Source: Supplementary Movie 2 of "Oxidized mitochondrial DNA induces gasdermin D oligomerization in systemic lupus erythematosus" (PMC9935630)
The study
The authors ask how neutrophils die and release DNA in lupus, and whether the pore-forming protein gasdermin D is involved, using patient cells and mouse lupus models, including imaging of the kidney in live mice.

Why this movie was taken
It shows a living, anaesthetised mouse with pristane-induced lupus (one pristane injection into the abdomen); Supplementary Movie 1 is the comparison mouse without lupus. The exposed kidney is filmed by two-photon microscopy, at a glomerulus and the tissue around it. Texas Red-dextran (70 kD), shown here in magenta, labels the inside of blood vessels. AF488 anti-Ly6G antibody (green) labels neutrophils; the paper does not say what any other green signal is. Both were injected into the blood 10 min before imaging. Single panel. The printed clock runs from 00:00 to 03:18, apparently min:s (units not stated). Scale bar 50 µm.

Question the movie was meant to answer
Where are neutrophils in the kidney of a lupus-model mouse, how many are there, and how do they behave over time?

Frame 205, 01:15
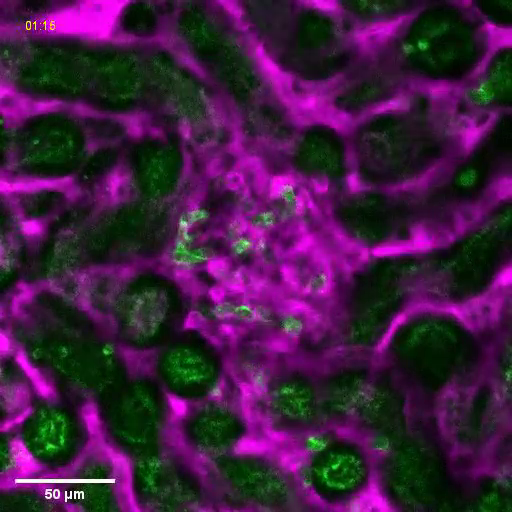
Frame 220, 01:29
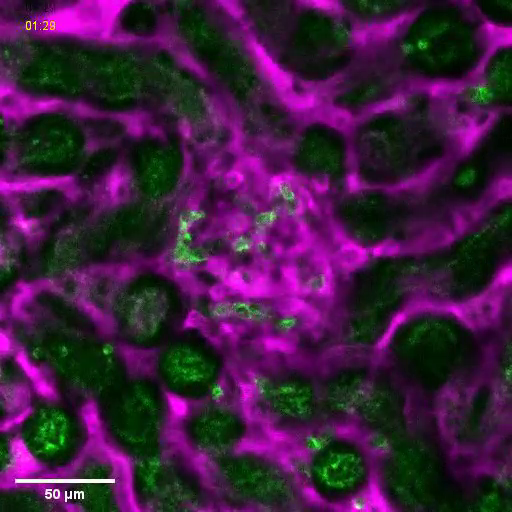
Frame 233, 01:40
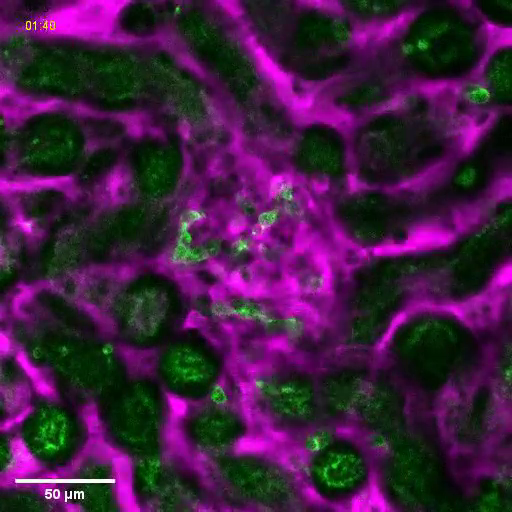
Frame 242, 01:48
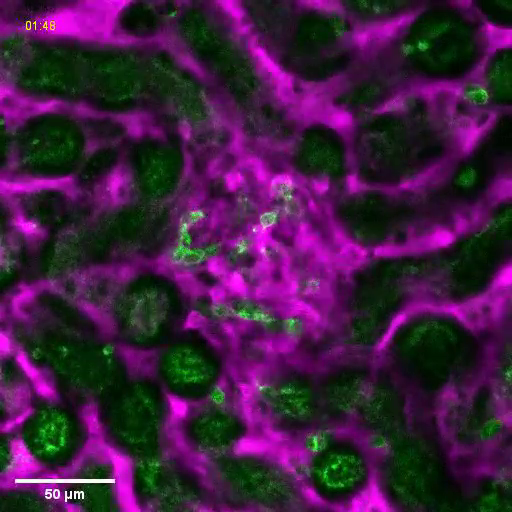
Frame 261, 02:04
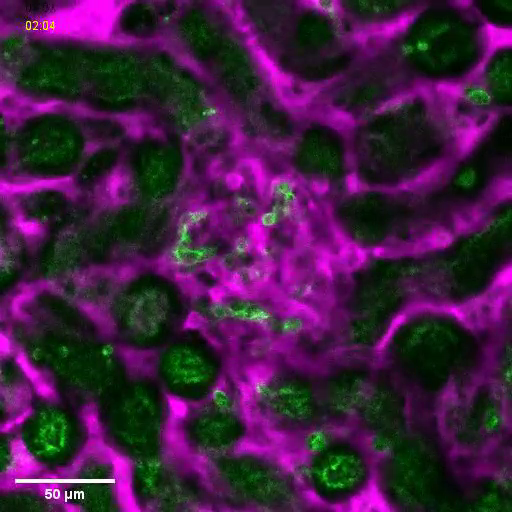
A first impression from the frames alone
Bright small beads lie between two neutrophils as one rounds up. Seen: from about 01:31 small, intense spots lie in the gap just below the upper partner cell. At 01:40 to 01:46 they look like a short beaded line leading toward the central neutrophil. They fade by about 02:04, before the partner draws up toward the newcomer. They are much smaller than a neutrophil. Established: migrating neutrophils can leave membrane trails, tethers or vesicles. Inference: these may be a retraction fibre, shed membrane or a tether between neighbours. Ly6G label cannot show whether DNA is present. A thin out-of-focus part of an intact cell is the main alternative.

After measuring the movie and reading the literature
White cell tail seems to leave brief bead
Once, beside one white blood cell in a kidney filter of a lupus-model mouse, a thin strand gave way to a single 2-micrometre bright bead that sat nearly still for about 20 seconds and vanished; it may be ordinary tail membrane or just part of a cell slipping through the focal plane.

What cannot be tested comes first. To say that a neutrophil shed a piece of its tail, one needs a fast z-stack and a membrane marker. This movie has neither, so detachment and its cause stay open. The evidence is one bead at one cell in one movie.

The bead itself is real. At frames 214-219 a thin green strand extends from the upper neutrophil into the gap. By frame 222 there is a tapering tail and one separate bead where the strand ended. It is about 2 um wide, four to five times brighter than its surround at frames 234-244, and stays within about 3 px until frame 244. The second 'bead' is the cell's own tail tip, and no line reaches the central neutrophil. The bead then slides about 4 um and is gone by frame 250. In-plane drift is under 0.3 px.

Tail membrane of the upper cell is my best reading, only narrowly. Strand, tail tip and bead lie in sequence, and the bead does not follow the cell. But several measurements go against it. The cell's visible area jumps from 175 to 263 px as the strand appears and stays high after the bead has gone, as if more of the cell had entered the optical section. The cell was already as compact before the strand as after, so its 'rounding' is a recovery. The plasma signal in the gap was also already high before, dipped, and returned. The bead dims twice, and the strand arrives with a small frame shift. Elsewhere one whole cell dwindles to a bright spot and grows again. None of the other spot tracks I inspected is a clear detached fragment.

The control movie has no such track, but few neutrophils in focus, so this is a weak absence. The two other movies opened use different labels and much slower sampling.

The paper reports neutrophil accumulation; its 'punctate' structures are Sytox-positive DNA lasting minutes. Figure 2a seems to show the same glomerulus inverted, with whole cells arrowed. The passages and supplements searched mention no tails or fragments.

The nearest opened work filmed Ly6G-labelled neutrophil migrasomes in mouse liver vessels, with real-time vesicle release there too and detaching uropods in vitro. At most the glomerular location would be new, and one ambiguous bead does not establish it.

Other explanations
(a) Edge, fold or tip of an intact cell (partner or an unseen one) entering and leaving the optical section: about 0.42, nearly equal to the best reading. For: partner area jumps at 213-215 and stays high; sudden appearance; dimming; at x217,y393 a whole cell dwindles to a bright spot and grows again, and at x267,y215 a bright tip outlasts its visible body. Against: no field-wide focus change and drift below 0.3 px, which does not test local depth motion. (b) Shed vesicle or migrasome-like body: about 0.15, contained in the best explanation. (c) Tether between two neutrophils: about 0.02; no continuity to the central cell. (d) Extracellular DNA or dying cell: about 0.02; no DNA dye here, partner still present to frame 299. (e) Platelet or antibody aggregate: about 0.03; the preceding strand argues against it. (f) Noise or codec artefact: about 0.01; four to five times its surround over many frames.

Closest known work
Nearest, PMC11251984 (passages opened): neutrophil migrasomes filmed by intravital anti-Ly6G labelling in mouse liver vessels; Ly6G+ vesicles about 1 um, most with retraction fibres, increased by E. coli or LPS. Same: label, intravascular, small Ly6G+ body near a tail. Different: liver, many cells, genetic tests. Left as new: at most the place (glomerular capillary, lupus model), from one ambiguous bead. PMC10897202 (passages opened): real-time Ly6G+ vesicle release in liver vasculature, mostly stationary, some moving. PMC7806483 (passages opened): elongated uropods detach to form trails, shown in vitro. PMC10909409 (passages opened): Ly6G-labelled glomerular neutrophils, about 10 per hour, dwell about 3.5 min; passages read mention no tails or beads. PMC10431918 and PMC13694715: abstracts only. Hyun 2012, Lim 2015 and Marki 2021 known only through citations in opened papers.

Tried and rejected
In-plane drift and field-wide focus change as the whole cause; local depth motion could not be tested. First clock-change test failed and was rerun. Tether to the central cell. Red colocalisation as proof of autofluorescence: gap near saturation, codec texture. Shedding rate from detector counts: 8 glomerular and 14 whole-field tracks are mostly tail tips, cell edges or partly focused cells. Cell rounding and dextran refill as support: weakened, because shape and gap signal before the strand were already similar. Partner shape after frame 251: mask merges with the neighbour.

